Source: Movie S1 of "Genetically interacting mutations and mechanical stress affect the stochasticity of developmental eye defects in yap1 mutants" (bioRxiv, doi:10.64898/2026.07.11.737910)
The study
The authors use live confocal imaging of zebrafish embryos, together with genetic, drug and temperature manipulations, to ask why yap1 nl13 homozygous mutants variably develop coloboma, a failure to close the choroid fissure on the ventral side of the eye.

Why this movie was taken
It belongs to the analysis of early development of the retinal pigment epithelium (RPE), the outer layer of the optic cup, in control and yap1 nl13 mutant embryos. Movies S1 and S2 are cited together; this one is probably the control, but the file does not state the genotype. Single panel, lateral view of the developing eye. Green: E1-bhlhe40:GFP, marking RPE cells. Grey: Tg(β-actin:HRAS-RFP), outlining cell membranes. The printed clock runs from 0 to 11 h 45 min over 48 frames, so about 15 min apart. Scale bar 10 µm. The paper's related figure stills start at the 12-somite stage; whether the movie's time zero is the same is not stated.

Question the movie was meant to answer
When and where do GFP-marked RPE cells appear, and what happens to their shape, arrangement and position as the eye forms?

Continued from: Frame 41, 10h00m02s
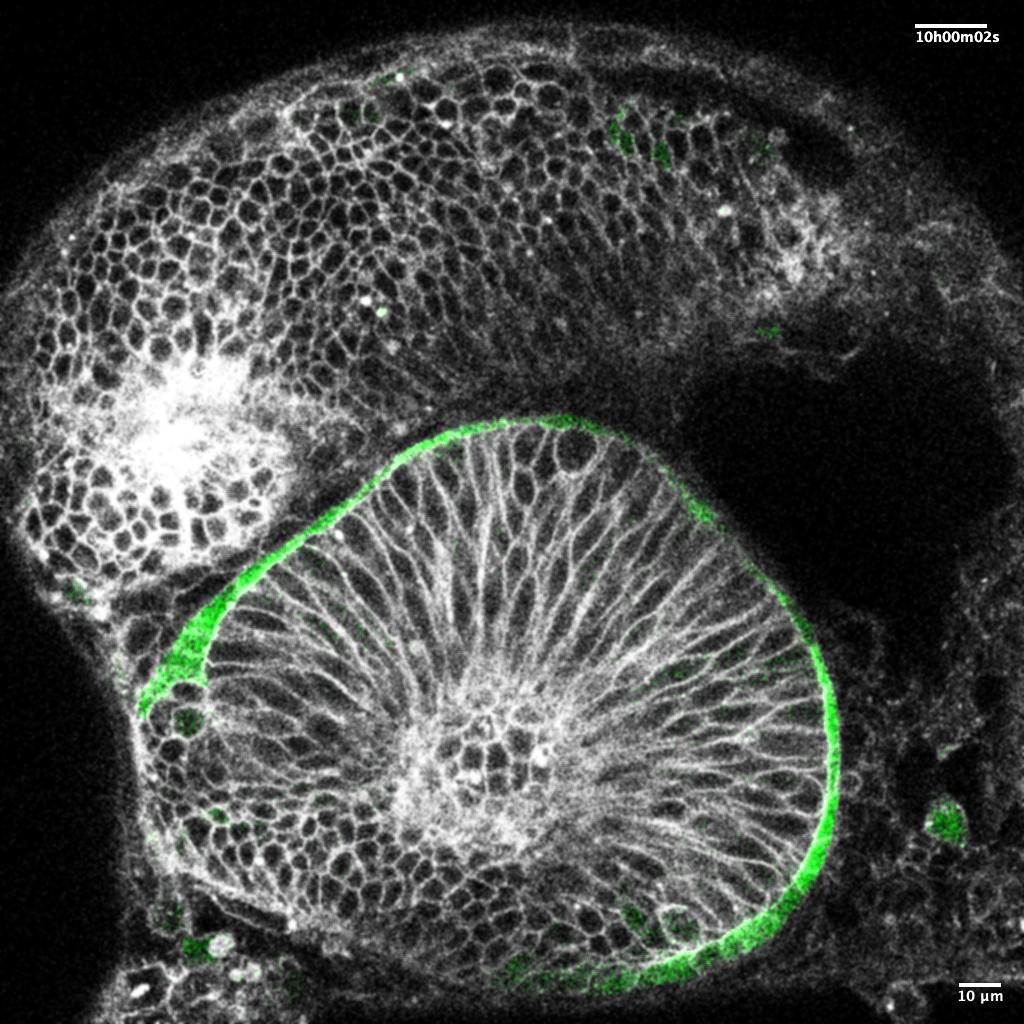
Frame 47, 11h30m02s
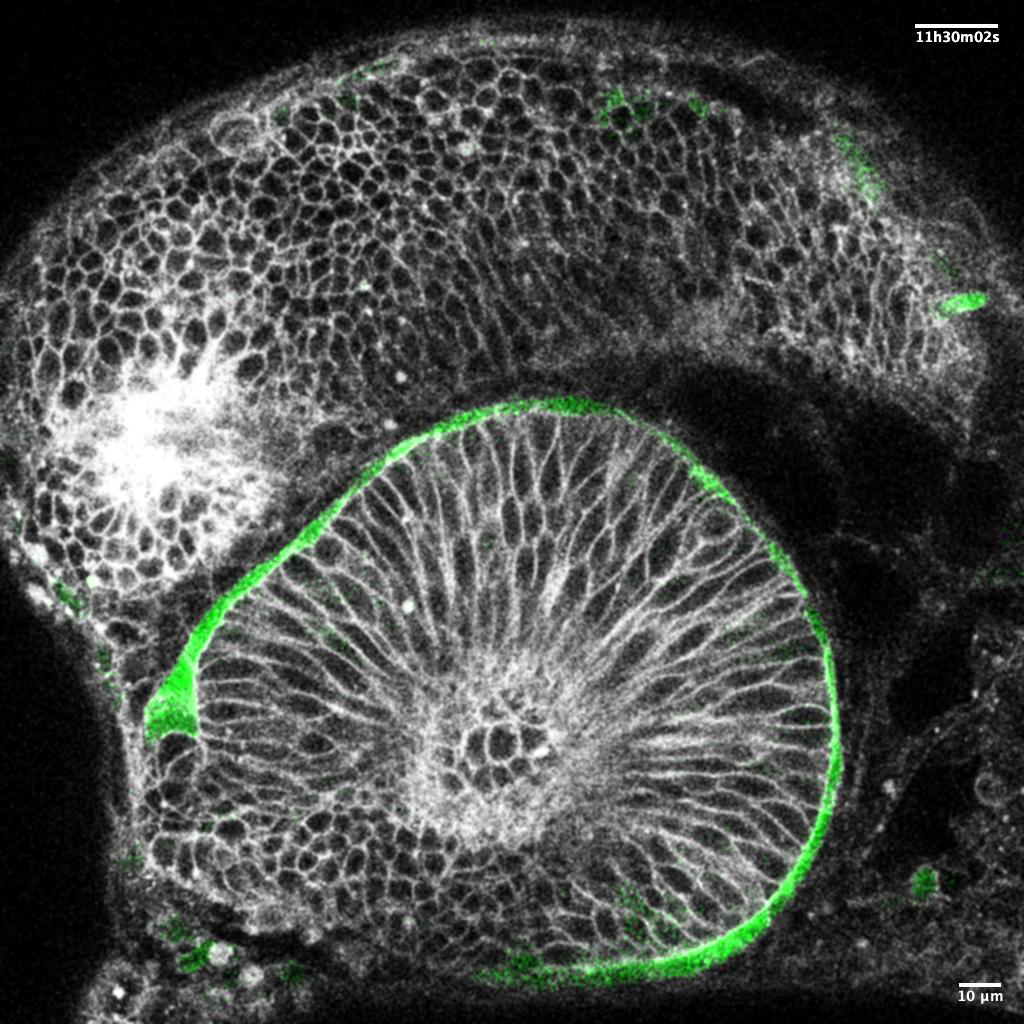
The RPE has shifted from rapid rim coverage to slower consolidation. At the rear, strong E1-bhlhe40:GFP spreads about 13 µm into the faint leading cells, but the faint edge itself gains only about 6 µm on the yolk-facing side. The flank thins behind it, so maturation and flattening continue. One weakly labelled cell in the leading file is large and round at 11h15m, probably in mitosis, and is no longer distinct at 11h30m. The front wedge advances about 5 µm, its tapered tip becoming blunt and concave against a rounded rim cell. Weak reporter in a neighbour just ahead of it fades by about 10h45m, so not every rim cell that starts the reporter keeps it in this plane. A small bulge on the otherwise thin rear crown probably marks an RPE nucleus.

The neural retina keeps its fan, and rounded, probably mitotic cells come and go beneath the RPE. The central polygonal cluster stays about the same size but gains sharper outlines, still most like lens tissue.

Behind the eye, a separate GFP-positive cell apparently moves along the brain's edge while changing shape. It is probably a crest cell, since the reporter is known in some near the eye (PMC8530511), but a macrophage is possible. The front ventral gap persists, without a resolved choroid fissure.

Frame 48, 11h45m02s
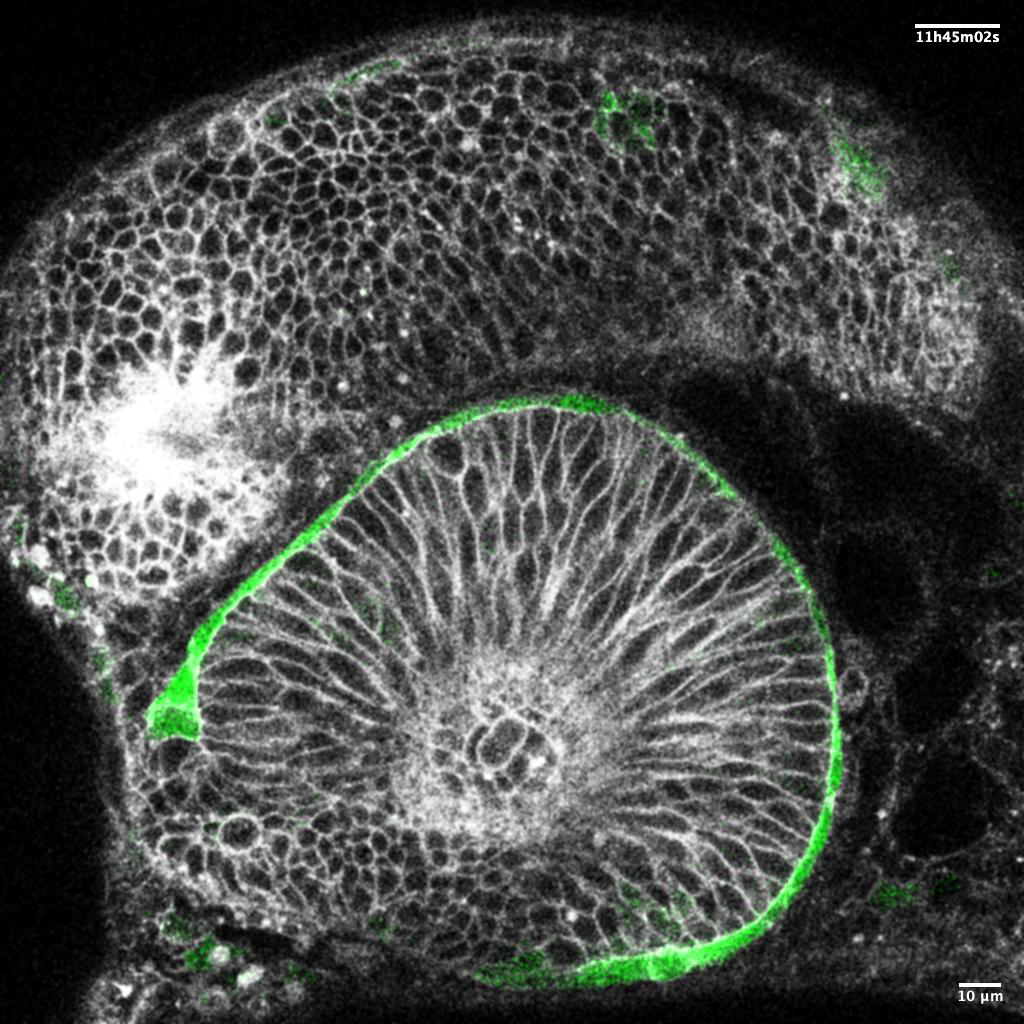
The RPE holds its position over this last interval, so consolidation continues. Neither rim advances measurably. At the rear, a bright cell ends sharply against a dimmer leading one, and the front wedge also carries a dimmer cell at its tip, as expected if E1-bhlhe40:GFP matures cell by cell. The front tip's hollow flattens as the rounded neighbour pressed against it loses its round outline, so the concavity was probably a passing dent from that cell, not a boundary feature.

In the central cluster, one cell now looks large, oval and smooth-edged, probably in mitosis. Retinal divisions have recurred beneath the RPE, so a division here, at the opposite end of the fan, favours lens over crosswise-cut retina, though a shifted plane remains possible. Another large round cell, also probably mitotic, appears among the crosswise-cut cells at the front.

The movie ends with the front ventral gap free of RPE sheet and no choroid fissure resolved, so it cannot show whether closure succeeds.

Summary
The RPE builds a large, thin sheet from few cells by switching on its programme, flattening, then extending around the growing retina. The optic vesicle begins as a thick epithelium without detectable RPE reporter. E1-bhlhe40:GFP first appears weakly at about 2h, clearly by 2h15m, on the upper rear rim, facing the brain and open space. That patch shifts about 12 µm toward the yolk as it brightens. By 4h, more patches have appeared along the dorsal rim, and by 5h30m they nearly join. The crown thins first, while edge cells stay thick; the front wedge does so to the end.

From about 6h, retinal cells lengthen into a fan, probably as the cup folds, though a shifted plane may contribute. From 7h15m to 10h, dim, boxy cells extend around the rear rim, brighten and flatten, and others appear beyond them. The front edge advances less. After 10h both edges slow. At 11h45m, RPE lines most of the outer retina, leaving the front ventral side uncovered, and probable lens cells occupy the fan's centre. No choroid fissure is resolved.

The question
The movie answers the question clearly for this plane, but only partly for the whole eye. Reporter-positive RPE appears on the upper rear rim at about 2h (visible at 2h30m), then along the dorsal rim. Short cells become a squamous sheet (7h), which extends around both rims, farther at the rear (10h, 11h45m). Dim, thick cells ahead of bright, flat ones support local recruitment plus flattening as drivers of spread. A few labelled cells round up (6h, 9h15m, 11h15m), and one is probably split in two by 9h30m. Division therefore occurs but looks rare, in line with the sharp fall in RPE proliferation reported elsewhere (PMC8530511); one plane at 15-minute intervals could miss more. The unstated genotype prevents conclusions about Yap or coloboma.

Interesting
1. The RPE's rear edge travels much farther than its front wedge. Some front rim cells gain weak reporter and join, but others fade. Front rim cells may commit later or resist spreading. Other work also describes posterior and ventral expansion, with ciliary-margin expression stronger at the rear (PMC8530511), so part of the rear signal, especially in cells inside the rim, may be ciliary margin. An oblique plane could exaggerate the difference. Photoconverting both rims and tracking them in 3D would separate late commitment from slow movement.

2. Membrane marker becomes concentrated at the front of the brain between 2h30m and 11h45m, with cell bodies radiating around it. This could be early neuropil, or a ventricular surface entering the plane; I have low-to-moderate confidence in neuropil. Acetylated tubulin and apical ZO-1 staining would distinguish them.

3. Some cells outside the eye gain reporter late, including a faint patch in the upper brain and cells behind the eye (10h, 11h45m). This reporter is known to come on in the pineal gland and a few crest cells around the eye after the cup forms (PMC8530511), which fits both places. Identity is not shown here, and immune cells or autofluorescence remain possible for some. A pineal marker and sox10 or mpeg1 co-labelling would test this.

